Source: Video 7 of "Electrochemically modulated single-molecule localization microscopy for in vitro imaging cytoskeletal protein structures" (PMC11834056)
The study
The authors stain purified cytoskeletal filaments (pig brain microtubules, rabbit muscle actin) with cresyl violet, a dye that fluoresces when oxidised and is dark when reduced. The filaments lie on a transparent ITO electrode, so the potential can be scanned while single dye molecules are imaged and localised.

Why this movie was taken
It is the control without electrochemical modulation, a zoom-in on the same actin filament as in the paired movie with 32 potential cycles. There are no cells. Single greyscale panel, wide-field fluorescence, 594 nm excitation; brightness reports cresyl violet emission. Dye 8.64 nM, actin 0.063 mg/mL. Camera exposure was 0.2 s per frame; the file has 2240 frames. The small image (64 by 30 pixels) is coarsely pixelated; no clock or scale bar, scale not stated.

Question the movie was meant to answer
With no potential scanning, how does the dye fluorescence on the filament behave over time and space, and can single molecules be told apart?

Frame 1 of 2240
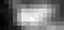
The system is a single actin filament, purified from rabbit muscle and lying on an ITO electrode, with cresyl violet as its only light source. Actin subunits assemble into a two-stranded helix about 7 nm wide, far below the diffraction limit, so the filament can be mapped only by locating dye molecules along it. Cresyl violet is a cation and probably associates with actin's acidic surface. Oxidised dye emits under 594 nm light, whereas dye that gains electrons goes dark. Scanning the electrode potential can drive that exchange. Here it is not scanned, so any change must come from slower or random processes, such as dye binding and leaving, spontaneous redox reactions, dark states or photobleaching.

At the start, much of the dye in this segment appears to be oxidised and emitting. Its fluorescence forms one broad patch with a brighter core and graded shoulders, while a dimmer signal continues at the edge of the field, perhaps from more dye along the filament. No separate single-molecule spots stand out. Several emitters probably overlap within one blur, but the coarse pixelation prevents a count, and one frame cannot exclude a single bright molecule over background. Later stepwise losses or shifts of the core would help distinguish these possibilities.

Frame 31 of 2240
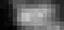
The dye on this filament segment is losing emitters, even though nothing is driving its redox state. The interval lasts about 6 s, taking 0.2 s per frame, which fits the paired movie's 32 sweeps. The centre drops by about a third within 2.4 s, partly recovers, and ends roughly a quarter below its start; both ends end about a fifth lower. The field-edge signal swings widely too and ends about 15% down, so a shared illumination or focus change may contribute. Probably some oxidised cresyl violet has bleached or entered long-lived dark states under the 594 nm light, perhaps by photoreduction, while a few molecules return or bind anew. Dye leaving the actin would look the same.

The patch keeps its outline, so the fluorescent stretch of filament appears to stay in place. Its brightest point moves from image to image, and the two brighter areas now seen within it could be separate emitters. Similar highlights came and went without persisting, so overlapping blinking explains them well. No clean single-molecule step is resolved.

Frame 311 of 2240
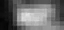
The dye at the far end of this segment, away from the field-edge signal, settles to a lower average, while faster random flicker goes on everywhere. Averaged over several seconds, far-end emission falls by about 15% within the first half-minute or so and then levels off; the near end hardly changes. Such early, saturating loss suits bleaching, or cresyl violet reaching a balance with long-lived dark states or with dye in solution. The segment dips about two thirds through the interval, and the far end and centre flare just as it closes. That flare is a short excursion and does not restore the average.

The far end fades while the near end stays bright and becomes the peak, and then the far end regains dominance. This strengthens the earlier suggestion of at least two emitting sites, because a lamp change would not swap the ends. The field-edge signal flickers in proportion as much as the segment, so part of the overall brightening and dimming may be shared. The filament probably stays put, with different dye populations taking turns to dominate. Their blurs still overlap, so single molecules remain unresolved.

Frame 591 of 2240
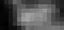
Cresyl violet at the far end of this filament segment emits in a compact local burst, behaviour closer to single-molecule blinking than anything so far. Emission first drops across the patch. The far-end spot then brightens, climbs in the next image 0.8 s later to well above everything else, and is gone 0.8 s after that, so the burst lasts roughly one to two seconds. The field-edge signal does not change, which excludes a lamp or focus cause. Probably one or a few dye molecules bound there or were re-oxidised, then left, bleached or were reduced again. The brighter second image could mean two emitters or one that was on for only part of the first.

Emission next builds at the near end and fades by the current frame, while the far end stays moderately bright. These separate time courses strengthen the case for at least two emitting sites. The edge signal also dims, recovers and dims again, so a shared change in focus or illumination may contribute to the slower swings. Even undriven, the dye blinks, but randomly and over overlapping emission.

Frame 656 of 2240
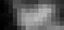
The dye on this filament segment blinks faster than my earlier notes implied. Within about 2.5 s the near end and centre brighten together, the centre peaks highest, and most of that excess is gone 0.8 s later. A few cresyl violet molecules there probably became oxidised or bound briefly, then were reduced or left. Changes this fast would look like slow fades or recoveries if sampled sparsely, so only averaged trends should be read as lasting.

After a dim, nearly even phase, the far end becomes weakly brightest. The near end then brightens again with the centre, leaving the segment brighter than at the start, so this region can still host emitting dye. The field-edge signal rises by about a fifth to a quarter during the first burst, so a shared illumination or focus change may account for part of it; the centre gains more. Repeated emission at one end could be one molecule or successive ones. Without a shared redox trigger, emitters appear to switch at different times, but their blurs still overlap and no single-molecule step is resolved.

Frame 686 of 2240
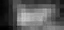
The dye on this filament segment keeps flickering around a similar level, with no sustained gain or loss over these 6 s. Emission rises over the centre and the far end, then contracts toward the far end. The near end regains the peak for one image, both ends brighten, the whole patch dims, and the far end leads again. Each state is gone by the next image about 0.8 s later, so cresyl violet switching is probably faster than that. Molecules turning on or off within an exposure would give intermediate levels rather than clean steps.

Each swing spreads over a blur-sized area, as light from a real emitter does; independent photon noise would not. That makes blinking the likelier source of the flicker, with shared lamp or focus changes adding to it. A single peak still does not identify one molecule. The far end's repeated return hints at a persistent or reoccupied dye site. Undriven, overlapping emitters remain inseparable here, while the filament shows no clear displacement.

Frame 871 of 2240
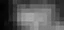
The dye at the near end flares repeatedly over these 37 s, as separate short blinks rather than one long burst. After the whole segment dims, emission at this end rises above the rest, later peaks well above the far end, and is raised again while the far end brightens too. Between these bright moments it drops back to ordinary levels within a second or two. The flares spread over a blur-sized area, so real local emission is likelier than photon noise. The same end flared earlier, so it may be a site where cresyl violet repeatedly binds or is re-oxidised.

The peak shifts inward between flares, which could mean a second molecule. The field-edge signal has a sharp spike of its own close to the first flare, so dye outside the segment flickers as well. The final dimming spans the segment and, to a lesser degree, the edge. Several emitters probably went dark or left, with some shared illumination or focus change possible, and this is not one clean off-step. Single molecules remain unresolved.

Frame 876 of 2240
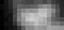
The dye on this filament segment brightens sharply within about a second. Emission rises by about a third at the near end, by a fifth in the centre and by a tenth at the far end. The field-edge signal climbs by about a fifth as well, so a shared change in focus or illumination could supply part of the jump. It cannot supply all of it, because the two ends gain so unequally. One or a few cresyl violet molecules near that end were probably re-oxidised, left a dark state or bound there from solution, with others in the centre.

This quick return shows that the preceding dimming was largely reversible: some emitters may only have blinked off briefly. The rise is fast enough for a single-molecule on-step, but the centre and edge brighten too and the blurs overlap, so the number of molecules cannot be told.

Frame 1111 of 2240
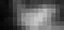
The dye on this filament segment keeps cycling between emitting and dark states, and the near end gives its strongest flash so far. The earlier burst fades, the near end stays dim for a while and the far end leads weakly. Emission then rises broadly, the field-edge signal included. About two seconds later a compact spot at the near end jumps by roughly a third within 0.8 s, far above the rest, and is below average 0.8 s after that. The far end and the edge gain only slightly during the jump, so a few cresyl violet molecules at this end probably lit up. The edge falls steeply afterwards, so the drop may be partly shared.

Next, both ends are bright at once with a dimmer middle, which supports two emitting regions. The far end then fades as emission gathers at the centre and near end. Averaged over several seconds the segment neither gains nor loses in this interval, so dark-state recovery or dye from solution can offset bleaching here. Peak positions within the near end vary, so it may hold several dye sites. The overlapping blurs still prevent a molecule count.

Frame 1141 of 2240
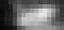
The dye at the near end enters another burst, ending this 6 s interval in a sharp flare. Emission first drops in the centre, leaving this end in the lead in most images. The lead is not continuous: about 1.6 s before the flare the far end and centre together brighten above it for one image. The near end therefore looks like a site that is lit often, not one that stays lit, and its peak keeps to nearly the same place. That tempers my last note: the varying peaks at this end need not mean several dye sites.

The near-end highlight then sharpens while the rest dims back, as expected if one or a few cresyl violet molecules were re-oxidised or bound there. Within the next 0.8 s this end climbs by nearly a fifth, and the centre and far end rise by similar proportions. The field-edge signal gains less, so several emitters probably add to this step, with some shared illumination or focus change possible. Their overlap again hides any single-molecule step.

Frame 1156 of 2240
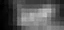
The dye at the near end drops out of its burst as abruptly as it entered, so this emission peak lasted under about 1.6 s. Within 0.8 s the near end loses most of its excess, and the rest of the segment dims too. The field-edge signal falls less, so a few cresyl violet molecules probably went dark or left the actin, with a small shared illumination or focus change possible. This mirrors the rise, but again it is not a clean single-molecule off-step.

Next, emission gathers in the centre for one image, while the field-edge signal stays level, then a weaker peak returns to the outer near end, and the segment settles dimmer than it began. The central gain is moderate, but it is blur-sized and local, so a brief emitter there is plausible. The near end still leads weakly, which fits either a residual emitter there or repeated dye visits. With no potential sweep to reset the dye together, overlapping emitters switch off without marking out individual molecules.

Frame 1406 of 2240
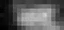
The dye on this filament segment fades, flares and fades again, then regains emission, so more than half-way through the movie short dark periods are still reversible. The main flare is at the near end. It steps up, stays raised across three successive images, roughly two seconds, and drops by about a quarter within 0.8 s, while the far end brightens and the centre barely changes. Such a plateau that ends locally is as close to single-molecule switching as this end has come, although one or a few cresyl violet molecules would fit equally well.

A compact spot at the near end stands out when the segment is dim, and the near side is brightest in about two thirds of the images. Most excursions last under a second, so this lead reflects a standing local excess, probably a favoured or more densely occupied dye site, with blinking on top. The flare peaks slightly outward of this spot, perhaps from a second emitter.

The final rise spans the centre and far end, and the field-edge signal gains somewhat too. Several emitters may have returned, with a small illumination or focus change possible. Such broad emission again buries any single-molecule step.

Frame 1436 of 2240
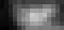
Cresyl violet in the centre of this filament segment switches on in the most compact burst so far, after about 5 s in which the centre already sits above its usual level and emission shifts only modestly between regions. Within 0.8 s the centre jumps far above both ends, while the ends and the field-edge signal change little, so a lamp or focus change cannot explain it. One or very few dye molecules were probably re-oxidised, left a dark state or bound briefly to the actin.

The next image, 0.8 s later, shows the centre with much of this excess lost but still brightest. The intermediate level fits one molecule going dark part-way through an exposure, or one of two emitters switching off. The burst adds to the earlier, weaker gain in the centre as evidence for an emitter there.

The near end briefly loses its lead beforehand, so its bright spot is not always dominant. Without modulation, a near-isolated emitter can appear by chance, but still over a bright background.

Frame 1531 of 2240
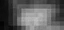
The dye in the centre of this filament segment keeps relighting after its first flash, then goes dark, and emission later returns more broadly. The centre is not lit throughout. About two and a half seconds in, the whole segment dims for one image, and over the next few seconds the centre brightens and fades more than once, ending with a very compact highlight. Repeated blinking by one cresyl violet molecule or visits by several in turn both fit, and the slight shifts of the peak do not decide between them.

That excess is gone within a few seconds, and the segment sinks to a low, nearly even level. The field-edge signal fluctuates without sinking to match, so dye locally going dark or leaving the actin explains this better than a lamp change.

Emission then recovers, first toward the far end and then in the centre, without the near end clearly leading. Several emitters probably returned, by re-oxidation or fresh binding, so their blurs merge and single molecules are hidden again.

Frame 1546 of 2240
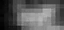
The dye on this filament segment loses some of its recent broad recovery, while emission at the near end picks up again. Over these 3 s the centre holds, drops by about a sixth within 0.8 s, mostly recovers in the next image and then slips again, ending modestly below its starting level. Changes this small and quick fit a few cresyl violet molecules blinking among many, although no single swing stands far outside the segment's usual flicker.

The outer side of the near end behaves differently. It brightens by about a quarter overall, with one brief dip, while the centre beside it falls and rises. One or a few dye molecules were probably re-oxidised or bound there, close to where earlier bursts began, although this end never stands far above the rest. The field-edge signal gains slightly as the centre dims, so a lamp change is an unlikely cause of the central loss. Emission still overlaps along the segment, and no single-molecule step is resolved.

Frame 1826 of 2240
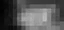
The dye on this filament segment goes through further dark and bright cycles, so even at roughly four-fifths of the movie bleaching has not exhausted its emitters. Emission first gathers between the centre and near end, then sinks, most deeply in the centre, leaving both ends faintly ahead. The field-edge signal holds, which points to cresyl violet locally going dark or leaving the actin.

A single bright image in the centre comes and goes within 1.6 s. The outer near end brightens next, and emission later surges across the core, peaking on the inner side of the near end, while the field-edge signal barely changes. Several molecules were probably re-oxidised or replaced from solution. The core is raised again some 9 s later, but in between it falls back and rises several times, so these are separate blinks and not continued emission.

Finally the segment dims, leaving a compact near-end highlight. The field-edge signal falls too, so focus or illumination may contribute to this last loss. The surge is too broad to assign to one molecule.

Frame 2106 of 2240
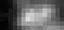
The dye on this filament segment still flickers near the end of the movie, finishing with a strong burst toward the far end. Emission first brightens broadly with the near end leading, then the far side takes over. The segment dims, partly recovers and dims again, leaving a weak near-end highlight each time, as expected from that end's standing excess. Between the last two of these states the centre flashes strongly in one image, and the far end then sinks to its lowest level of the interval.

At the close the whole segment brightens within 0.8 s. The inner side of the far end gains most, rising by about 40%, with a second highlight at the near end and a dimmer region between. The field-edge signal rises by nearly a fifth, so a shared illumination or focus change probably contributes, but it cannot produce the larger local gains. One or a few cresyl violet molecules probably became re-oxidised or bound at each spot. The two highlights strengthen the case for separate emitting sites, although this is one image. Even without modulation, chance can briefly separate emitters, but the bright background still prevents a molecule count.

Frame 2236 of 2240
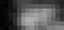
The dye on this filament segment passes its emission from the far end to the centre and then to the near end, sinks to a low level and flares weakly, so it is still blinking as the movie closes. The far-end burst loses much of its excess within 0.8 s while the centre peaks, and a compact near-end spot takes the lead some 3 s later. Over the next 13 s or so emission sinks, with brief partial recoveries at the far end and then the near end and centre, to a dim, nearly even level. The field-edge signal holds, so cresyl violet going dark or leaving the actin explains this better than lamp or focus drift.

The near end next brightens modestly while the centre stays dim, then within about a second the far end and centre flash for one image. By the last frame weak emission favours the centre and far end, and the segment is dimmer on average than in earlier stretches.

Without potential scanning, reversible switching or dye exchange evidently sustains random, mostly sub-second flicker and occasional local bursts. Some nearly stand alone, but overlapping emission leaves no clear single-molecule steps.

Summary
Cresyl violet probably binds actin's acidic surface and emits only when oxidised, so brightness reports how much emitting dye lies on the filament. Here no potential sweep drives the redox exchange. The paired movie shows 32 dark periods over the same 2240 frames; at 0.1 V/s each cycle takes 14 s, which makes each frame 0.2 s and this movie about 448 s. The segment began bright and its average fell about 10% within the first half-minute, mostly at the far end, perhaps as dye bleached or entered dark states. It then declined slowly, ending about 15% below its first 10 s (far end about 27%, near end about 11%).

On top of this the dye flickered by roughly 8–10%, almost uncorrelated from one image to the next 0.8 s later. Bursts recurred at the near end, next to the field-edge signal (around frames 1005 and 1141; about 201 and 228 s). Others arose in the centre (frame 1433; about 286 s) and at the far end (frames 449 and 2106; about 90 and 421 s). Reversible dark states or dye exchange probably sustained this activity. The filament showed no clear displacement; a late shift of a fraction of its blur cannot be excluded.

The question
The movie answers this partly. Without potential scanning, the dye stays lit throughout and fluctuates irregularly, with no rhythm at the sweep period. Different parts of the segment brighten at different times, and each swing covers a blur-sized area, so emitters rather than photon noise are the likely source. The field-edge signal fluctuates in proportion at least as much and partly in step with the segment, so some of the change is shared. Near-isolated emission appears by chance, best in the far-end burst at frame 449 and the central burst at frame 1433, each gone within about one to two seconds.

Single molecules cannot be reliably told apart. Emission overlaps above a bright background, and no clean on- or off-steps were resolved; a two-second near-end plateau around frame 1281 comes closest. In the paired movie the segment goes dark in every cycle, about half the time, and relights to an undiminished level. Sparse emitters must pass through each transition there, but whether they localise better needs the authors' localisation data.

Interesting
1. The near end flares repeatedly and is also the brightest spot on average, here and among the brightest in the paired movie. It could hold a favoured dye site, such as a filament end, a local defect or a second overlapping filament, or dye on the ITO beside the actin. I am fairly sure of the standing excess but not of its cause. Labelled capping protein, high-resolution AFM and bare-ITO controls would test this.

2. Emission persists after the early loss, and the driven segment does not fade while this one does. Fresh dye may replace bleached dye, or the same molecules may return from dark states. In the related oxazine ATTO655, light-driven dark states lasting about 50–170 ms have been attributed to photoreduction, with oxygen restoring the dye (PMC13360799); that would suit the sub-second flicker here, but cresyl violet may differ. Washing out free dye, or varying its concentration and measuring off-times, would separate these; removing oxygen would test re-oxidation.

3. The far end fades more than the near end. More bleaching, slower dye exchange there, or slight drift along the filament could explain it. My confidence in the cause is low. Raw data with fiducial beads, and repeating the recording at different laser powers, would test it.

